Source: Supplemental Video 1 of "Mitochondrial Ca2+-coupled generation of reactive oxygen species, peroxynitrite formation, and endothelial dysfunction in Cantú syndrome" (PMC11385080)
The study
Cantú syndrome is caused by gain-of-function mutations in the subunits of vascular ATP-sensitive potassium (KATP) channels. The authors study endothelial function in small mesenteric arteries from normal and mutant mice.

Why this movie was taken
It tests KATP channel drugs on endothelial calcium. A third-order mesenteric artery from a Cdh5-GCaMP8 mouse (calcium sensor only in endothelial cells, brighter when calcium rises; no Cantú mutation) was cut open and pinned flat. Left: grayscale fluorescence; right: the same field in pseudocolour. Printed labels give the solution: the movie opens in 0 mM calcium and ends in "CCh + Pin & Glib". By the methods, a 50 s baseline is followed by carbachol (CCh, muscarinic agonist, 10 µM, with 2 mM calcium), then added pinacidil (Pin, KATP opener, 10 µM), then added glibenclamide (Glib, KATP blocker, 10 µM), 150 s each. 60× objective, acquired at 2 frames/s; clock 00:00 to 08:19 (min:s). Scale bar 10 µm. Supplemental Video 3, from a mutant mouse, has the same drug sequence; the file caption says Video 1.

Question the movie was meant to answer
Do opening and blocking KATP channels affect endothelial calcium signals during carbachol, and if so, how and where?

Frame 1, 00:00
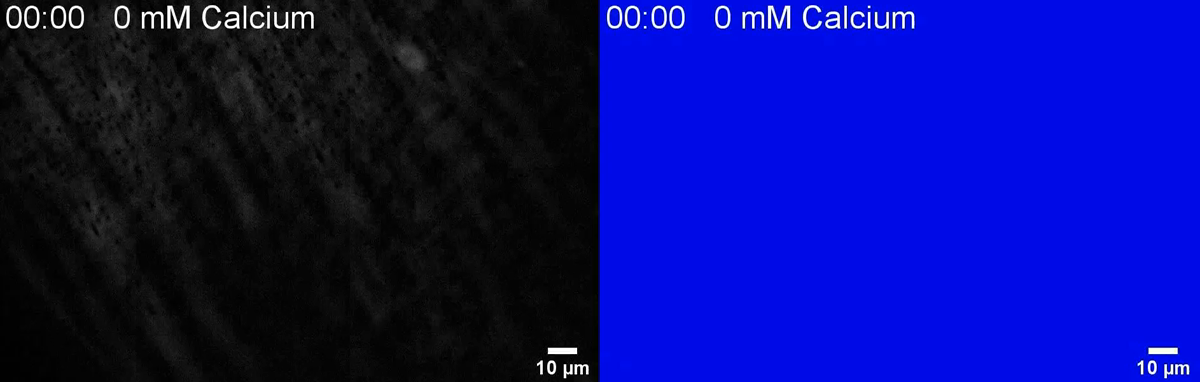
The endothelium is at rest: with no calcium in the bath there is nothing to enter from outside, and no agonist is yet emptying the stores. GCaMP8 gives only dim, elongated streaks, probably endothelial cells lying along the vessel axis. The pseudocolour map is featureless even over the brightest cell, so it probably shows change from this starting image rather than absolute calcium. One compact brighter spot could be a cell with more sensor or higher resting calcium; a single frame cannot say. The small dark dots are probably holes in the weakly autofluorescent internal elastic lamina, where endothelial projections can reach smooth muscle.

In such arteries, carbachol acts on muscarinic receptors, and Gq and phospholipase C make IP3, which releases calcium from the endoplasmic reticulum; entry through plasma-membrane channels sustains the signal. Calcium then drives nitric oxide synthesis and opens IK and SK potassium channels, relaxing the muscle.

KATP channels could tune this through voltage. Pinacidil-induced hyperpolarization, arising in endothelium or spreading from muscle through gap junctions, should increase the driving force for calcium entry, because endothelium relies little on voltage-gated calcium channels. Falling muscle calcium might instead reduce signals at the projections. Glibenclamide tests whether any pinacidil effect needs KATP.

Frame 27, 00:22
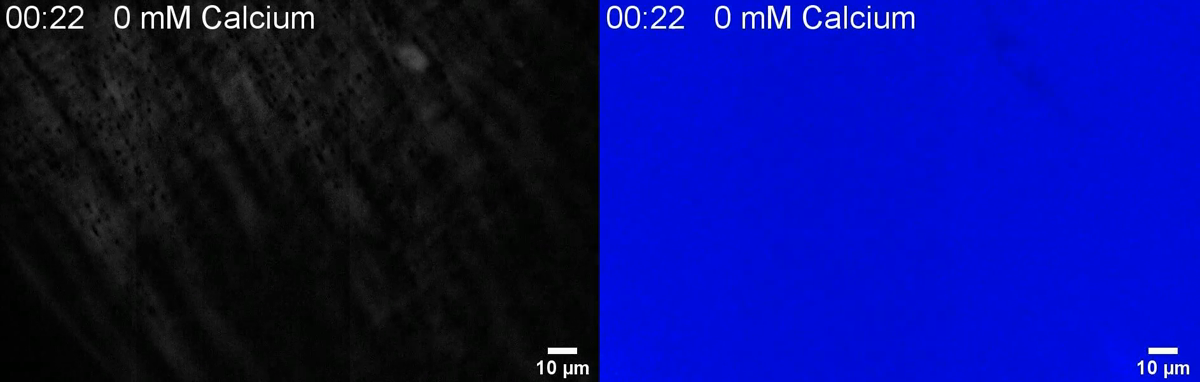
The endothelium stays quiet through the first 22 s: no cell flashes and no calcium wave crosses between neighbours. Without bath calcium or agonist, neither calcium entry nor IP3-driven store release is producing a detectable signal. The compact bright cell holds nearly steady in the GCaMP8 image, so it is not caught in a transient; high sensor content or a stable resting level remains possible.

The change map shifts slowly and almost uniformly, with a faint streak developing beside the bright cell. Cells gradually losing resting calcium into calcium-free solution could contribute, but bleaching or slight tissue movement could do the same, and the GCaMP8 image does not dim to match. A drop in resting calcium is therefore not shown, and the absence of transients is the firmer baseline for judging carbachol.

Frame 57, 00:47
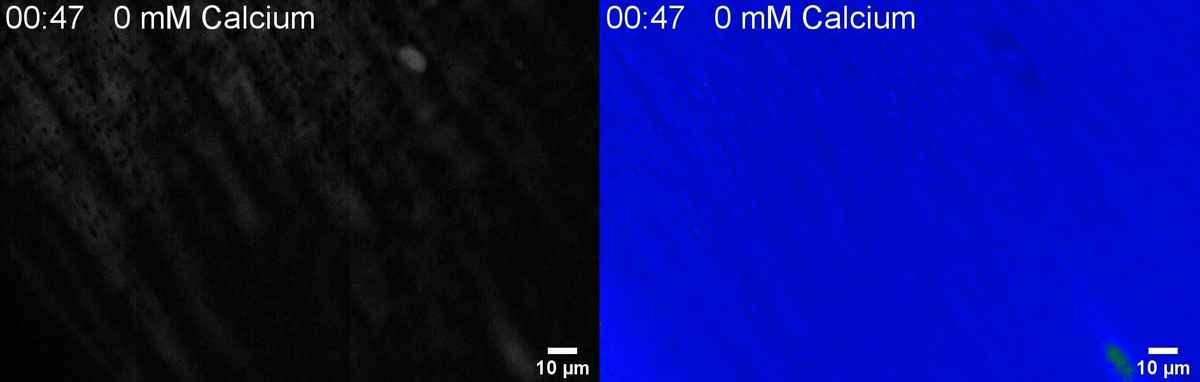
Most of the endothelium remains quiet up to 00:47, still labelled 0 mM calcium, with no flashes and no wave crossing between cells. The exception is one elongated streak at the field edge near the scale bar, probably part of a single endothelial cell. Its GCaMP8 signal climbs slowly from about 00:20 and is still rising at 00:47, while neighbouring cells do not follow.

A calcium rise here would have to draw mainly on the endoplasmic reticulum. In rat mesenteric arteries, spontaneous IP3-receptor events do persist without bath calcium (PMC6891240), but I would expect those to rise and fall within seconds. A climb lasting nearly half a minute fits better with the cell moving into focus as the pinned tissue shifts: from about 00:30 the lamina holes elsewhere blur steadily and the change map gains fine relief at their scale. A slow calcium rise in this one cell remains possible.

The baseline is therefore quiet but drifting, so small local changes after carbachol will need caution.

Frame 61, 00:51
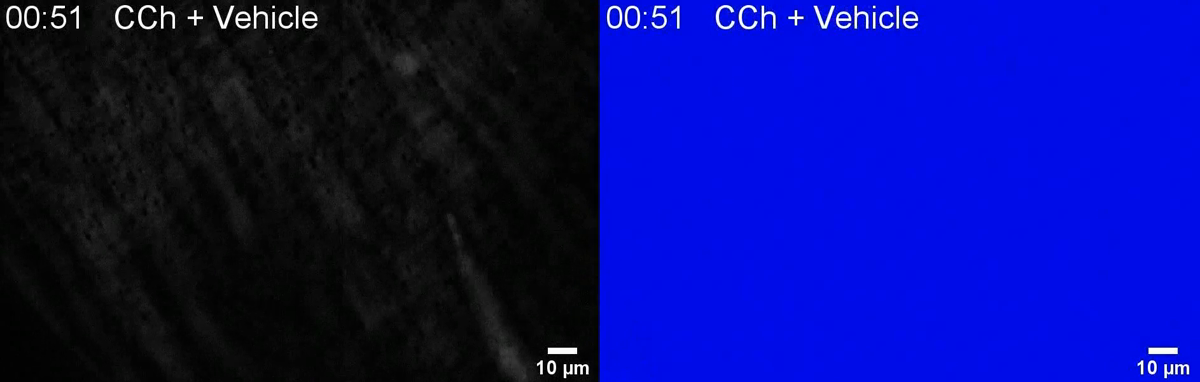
The endothelium has not yet visibly responded to carbachol. The label switches at 00:49-00:50 to CCh + Vehicle, which by the methods also returns 2 mM calcium, but most cells are as dim at 00:51 as before and no flash or wave appears. Drug may still be reaching the cells, which must then build up IP3 before their stores open.

The abrupt change at the switch is probably a join between two recordings rather than biology. The change map goes flat in one step, even over the bright streak, supporting my reading that it shows change from a starting image, now apparently taken anew. Any calcium rise before this segment began would therefore be hidden in the map.

In the GCaMP8 image, the cell near the scale bar now shows a sharp, tapered end, while the compact bright cell looks dimmer and softer. Opposite changes in two cells suggest a shift in focus, though an early calcium rise in the tapered cell remains possible.

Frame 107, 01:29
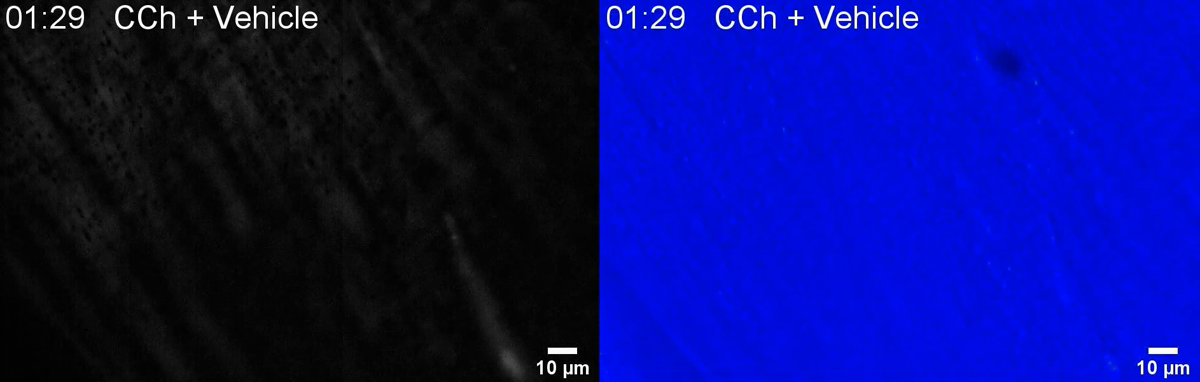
One elongated endothelial cell gives the first candidate response to carbachol: beside the former compact bright spot, its GCaMP8 signal nearly doubles from about 01:16, peaks near 01:19 and is back near its starting level by 01:29. IP3-driven store release, with entry from the restored bath calcium, could produce such a transient. The lamina holes blur as it rises, so focus could contribute, but they stay blurred while the cell dims, which favours calcium. Most neighbours stay dim and no wave spreads, so the response is weak and local.

A sharp, thin streak roughly 20 µm long brightens a short way off, peaking near 01:26 and fading by 01:30. It may be a slender cell process, but it is too isolated to assign. Tiny bright points along the responding cell could be calcium rising in projections through the elastic lamina, yet blur filling a dark hole would also read as an increase, so I would not call them projection signals.

The compact bright cell fades in place from the switch, losing about half its signal by 00:57 and nearly all by 01:10, and leaves a fixed dark patch in the map. It probably left focus or lost its sensor, since carbachol should not lower calcium; whether it was an intact endothelial cell is doubtful.

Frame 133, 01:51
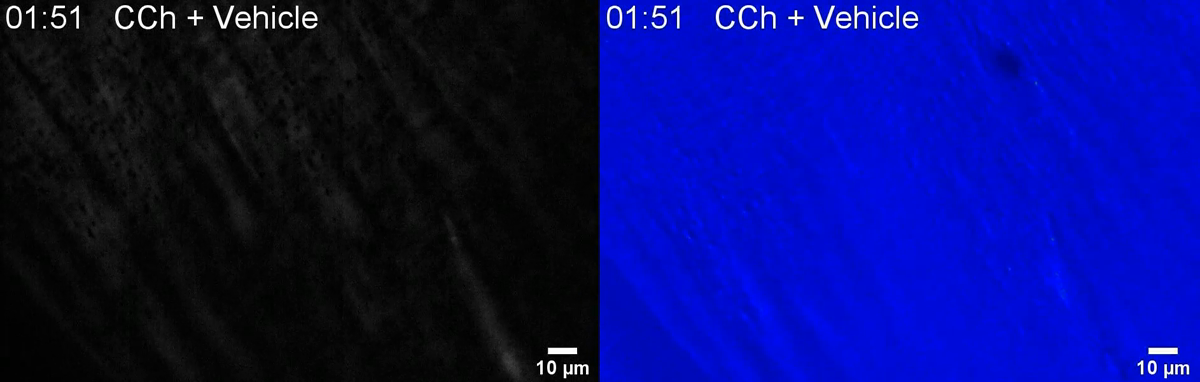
The same endothelial cell beside the lost bright spot fires again. Its GCaMP8 signal strengthens along much of its visible length at 01:33 and is nearly back to its starting level by 01:37, while its neighbours stay dim. A rise and fall within seconds, in one cell and without a matching shift in the lamina holes, fits a calcium transient better than focus drift. Repeated IP3-driven release and reuptake by the endoplasmic reticulum could produce it, with calcium entry helping. Carbachol and bath calcium returned together, so this movie cannot separate their effects.

A few points inside the cell brighten and fade with this transient, so they may mark local release sites or projections. The points beside the dark patch persist to 01:51 whether or not the cell fires, so they are probably fixed structure, not ongoing signals.

From 01:44, streaked relief spreads through the change map and the cell near the scale bar dims by 01:51, probably from tissue movement or focus drift. No wave crosses the endothelium, so the pre-pinacidil response remains sparse.

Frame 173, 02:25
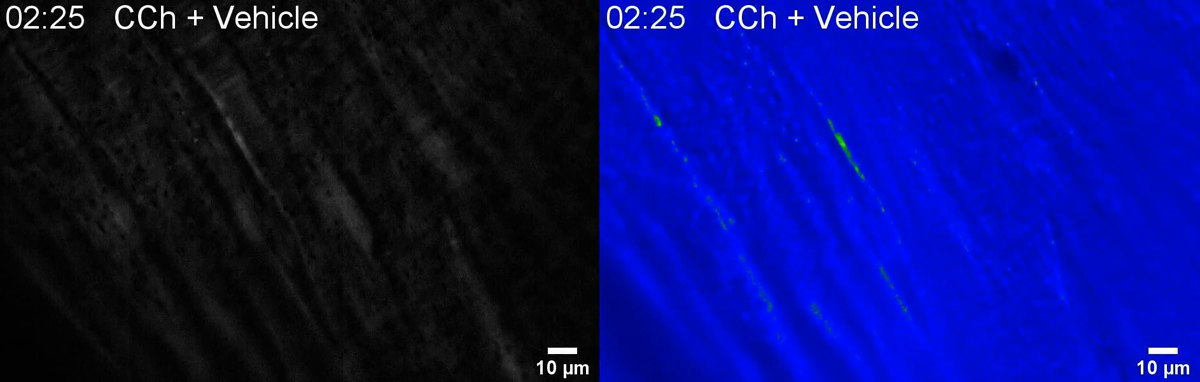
One endothelial cell fires the strongest and clearest calcium transient so far. Lying beside and beyond the tip of the tapered cell near the scale bar, it begins at about 02:04, fills its roughly 40 µm spindle-shaped body by 02:06 and is dark again by 02:11. A rise filling the whole cell and ending within about 7 s fits IP3-driven store release, probably with some calcium entry, followed by rapid clearance. Focus drift is less likely, because the lamina texture barely changes. The adjoining tapered cell does not fire, so any signal passed to it was too weak to recruit it.

At 02:18 to 02:23 two more bodies rise and fall, weakly and almost together, about 30 µm apart: one beyond the first cell, toward the former bright spot, and another to its side. They start some 14 s after the first cell and several seconds after it has cleared, so relay from it is unlikely and independent firing is simpler.

From 02:02 to 02:25, several thin lines along the vessel axis rise slowly together in the change map, while the GCaMP8 image sharpens there and the tapered cell dims. Focus drift probably explains most of this, though slow calcium accumulation could add to it. Firing by at least three cells, together with this drift, is the baseline before pinacidil.

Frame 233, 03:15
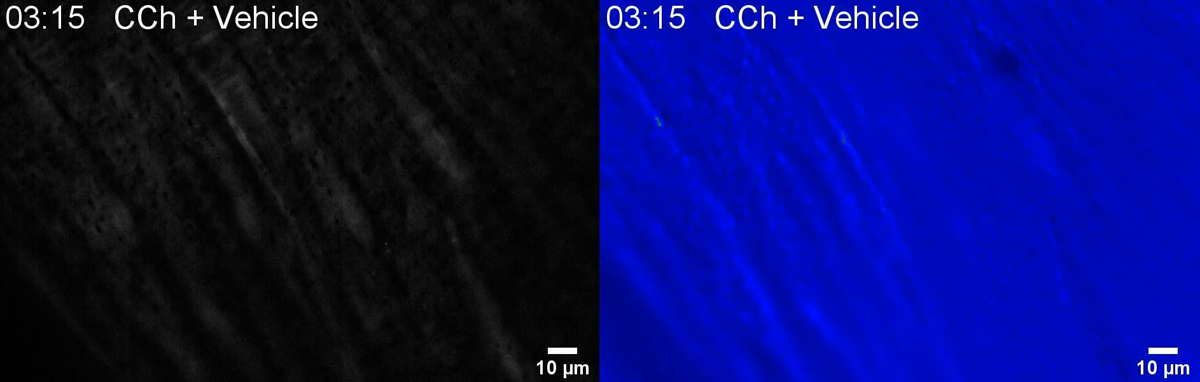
Several endothelial cells now fire one after another under carbachol, so the response before pinacidil is more active than before. The cell that rose weakly at 02:20 does so again at 02:38 to 02:43. A short body fires at 02:48 to 02:52, and its side neighbour more strongly at 02:54 to 03:00, filling a slender end that had looked like one of the slowly rising thin lines. Asynchronous transients that clear this fast fit repeated IP3-driven store release and reuptake, probably with calcium entry.

From 03:05 a signal then passes along a row of neighbours, the clearest spread so far. A body beside the tapered cell starts first, the cell that fired at 02:06 follows within about 1 s, and the cell of 02:20 and 02:38 follows 2 s later; all are dark by about 03:13. Roughly 50 µm covered in about 3 s fits a regenerative cell-to-cell signal better than chance coincidence. This row lies about 50 µm from the pair active at 02:48 to 02:58, with mostly quiet tissue between, so those two groups probably fired independently.

The remaining thin lines fade together by 03:15, which still favours focus drift, though falling calcium could contribute.

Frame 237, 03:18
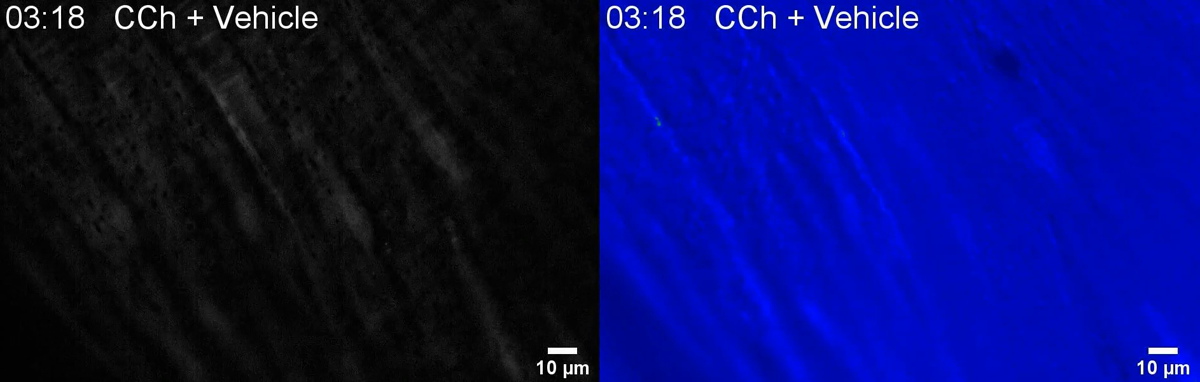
Part of the endothelium begins to brighten while most of the sheet rests after the run of transients. Near the scale bar, to the side of the tapered cell, a faint patch elongated along the vessel axis appears at about 03:16. It strengthens steadily to 03:18, with its GCaMP8 signal more than doubling from a very dim start. A local rise over 2 to 3 s could be the start of a calcium transient, driven by IP3-dependent store release with entry through the plasma membrane. However, the tissue along the tapered cell has also been brightening more slowly since about 03:12, so focus drift could contribute, and the patch's peak and fall have not been seen.

Meanwhile the streak-like cell that gave the first carbachol response remains modestly raised after small, repeated rises near 03:01 and 03:13. No neighbour visibly fires just before the patch, so nothing here shows a signal arriving from another cell; independent firing to carbachol is the simpler reading. The endothelium therefore remains asynchronously active before pinacidil.

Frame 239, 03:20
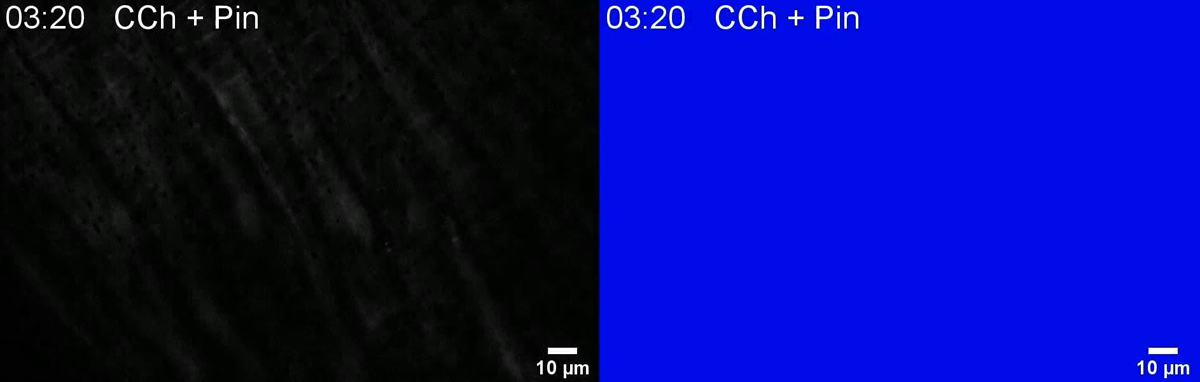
The endothelium enters the pinacidil period with low-level carbachol activity still under way. The cell raised along its body at 03:18 is the streak-like one that gave the first carbachol response; the cell that fired at 02:06 is dark. Its apparent fading at 03:19 says little, because that view straddles the switch, with both printed labels superimposed, and so probably mixes two recordings. Whether its calcium was falling before pinacidil arrived cannot be told.

At 03:20 no cell visibly fires. The whole GCaMP8 image is about a third dimmer and the change map goes flat at once, as at the carbachol switch, so this is a new recording with a new reference, not calcium collapsing everywhere. That hides any sustained carbachol rise from the map, and the fate of the patch brightening beside the tapered cell is lost. The interval between the two recordings is unknown, so pinacidil may have acted for longer than the clock suggests. Whether KATP opening matters must be judged from the transients that follow.

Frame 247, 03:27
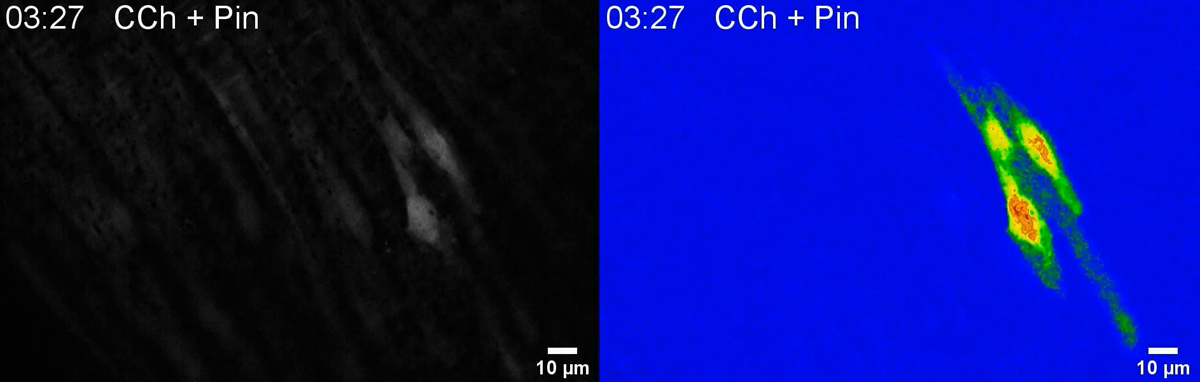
Calcium now spreads through a cluster of neighbouring endothelial cells, the strongest cell-to-cell sequence so far. The cell that fired briefly three times under carbachol starts at a spot in its body at 03:23 and fills along the vessel axis by 03:24. By 03:26 a second body end to end with it and a side neighbour have risen, and at 03:27 both exceed the first, which has levelled off. A thin strip alongside the tapered cell follows, while the rest of the sheet stays quiet.

A spread of roughly 30 µm in about 3 s fits a signal that renews store release in each cell, which explains why the later cells are not weaker. IP3 or calcium crossing gap junctions is the classical route, but in mesenteric arteries such waves have been reported to pass by receptor activation in the next cell, without gap-junction diffusion (PMC12243451). Near-synchronous independent firing is less likely.

Pinacidil's role is unproven: the same row had fired in the opposite order at 03:05 under carbachol alone, and hyperpolarization should reach coupled cells almost together. It could still enlarge the rise by driving calcium entry. The signal fills whole cell bodies, so nothing points to projections.

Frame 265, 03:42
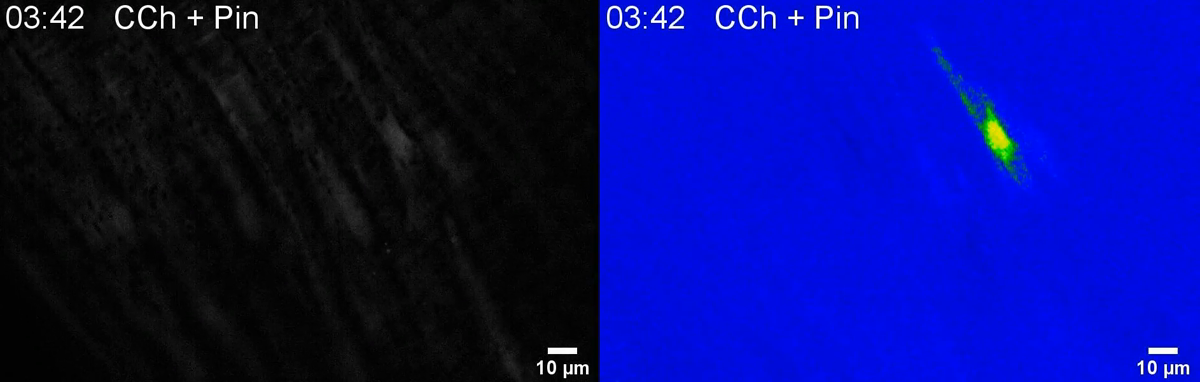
The neighbouring endothelial cells clear their calcium while the cell that fired first holds its own up. The end-to-end cell, side neighbour and thin strip stay high until about 03:30 and are back near reference by 03:33, the fast recovery expected when the endoplasmic reticulum and plasma-membrane pumps outpace release. The first cell keeps a nearly constant core to 03:42, about 19 s after it began; its own three carbachol transients before pinacidil each lasted only 4 to 6 s. Its slender end fades, then rises again by 03:40 to 03:42. Focus drift is unlikely, as the surrounding map stays flat.

Continued IP3-driven release, calcium entry, or both probably sustain this plateau. A switch from brief transients to a plateau in the same cell is what pinacidil-induced hyperpolarization favouring entry would predict, but coupled neighbours should share the voltage and they recover, so something particular to this cell is also needed.

The neighbours do not refire beside this raised cell, so high calcium next door is not enough to keep recruiting them. Their stores or IP3 receptors may be refractory, or the cell may no longer pass on enough signal.

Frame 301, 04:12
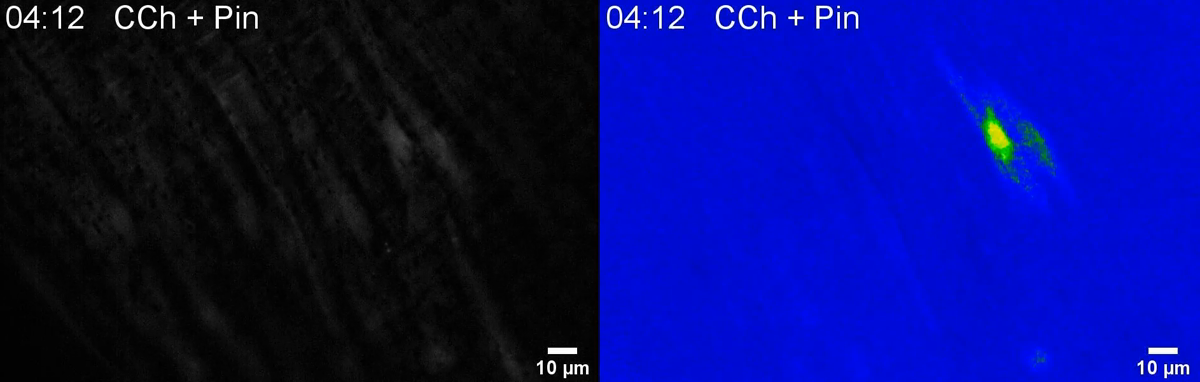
The first cell's plateau now shows repeated calcium rises on a raised floor. Its core stays high but waxes and wanes roughly every 10 s, and its ends fill and empty: both are raised at 04:02, almost gone at 04:07 and partly back by 04:12. Cycles of IP3-driven release and reuptake in the endoplasmic reticulum, with calcium entry maintaining the floor, could produce this.

An adjoining cell fires brightly along its whole body at 03:47, clears by 03:52 and rises weakly again by 04:12. Neighbours beside the raised cell can therefore still be recruited, or fire independently. Two side-by-side cells farther away rise together from about 03:54 and are quiet by 04:00, while the first cell is low, so no single rhythm drives the sheet.

A small ring-tipped streak starts at 03:43, peaks at 03:47 and decays slowly to about 04:01 without moving. It is sharper and shorter than these cells; staying in place and fading smoothly fits a small cell process or projection better than passing debris, though one event cannot decide.

Pinacidil has produced no visible sheet-wide rise or silencing; firing remains local and asynchronous, as under carbachol alone.

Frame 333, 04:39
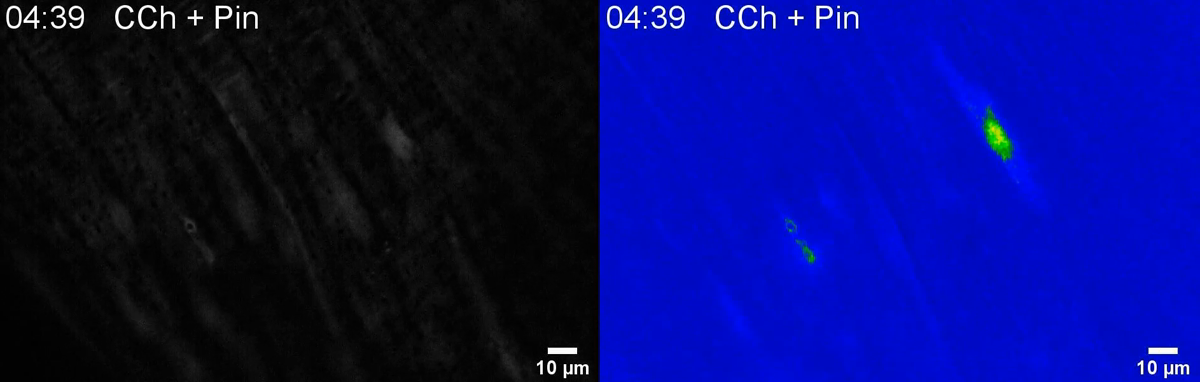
Under carbachol plus pinacidil, the endothelium now fires in local groups, away from the first cell as well as around it. Far from it, a signal spreads rather than igniting at once: bodies at the field edge rise at 04:17, one giving the strongest rise of this segment so far, and by 04:20 to 04:22 the next bodies along the vessel axis and the ring-tipped streak join, about 45 µm away. Most of this is clear by 04:26. Regenerative store release passing between neighbours, followed by fast reuptake, fits best.

Meanwhile the first cell's core stays raised. The cell end to end with it fires from 04:24, a further body with a thin strip from 04:26, and the side neighbour at about 04:33, so a signal may be passing around the cluster, though independent firing is possible. A distant cell fires at 04:34 to 04:38.

The ring-tipped streak fires again at 04:36 to 04:40, at the same site as before and dark between, so it is living tissue: perhaps a small cell process, or a projection around a lamina hole.

Firing seems more frequent than under carbachol alone, but without a carbachol-only time control, pinacidil cannot be credited.

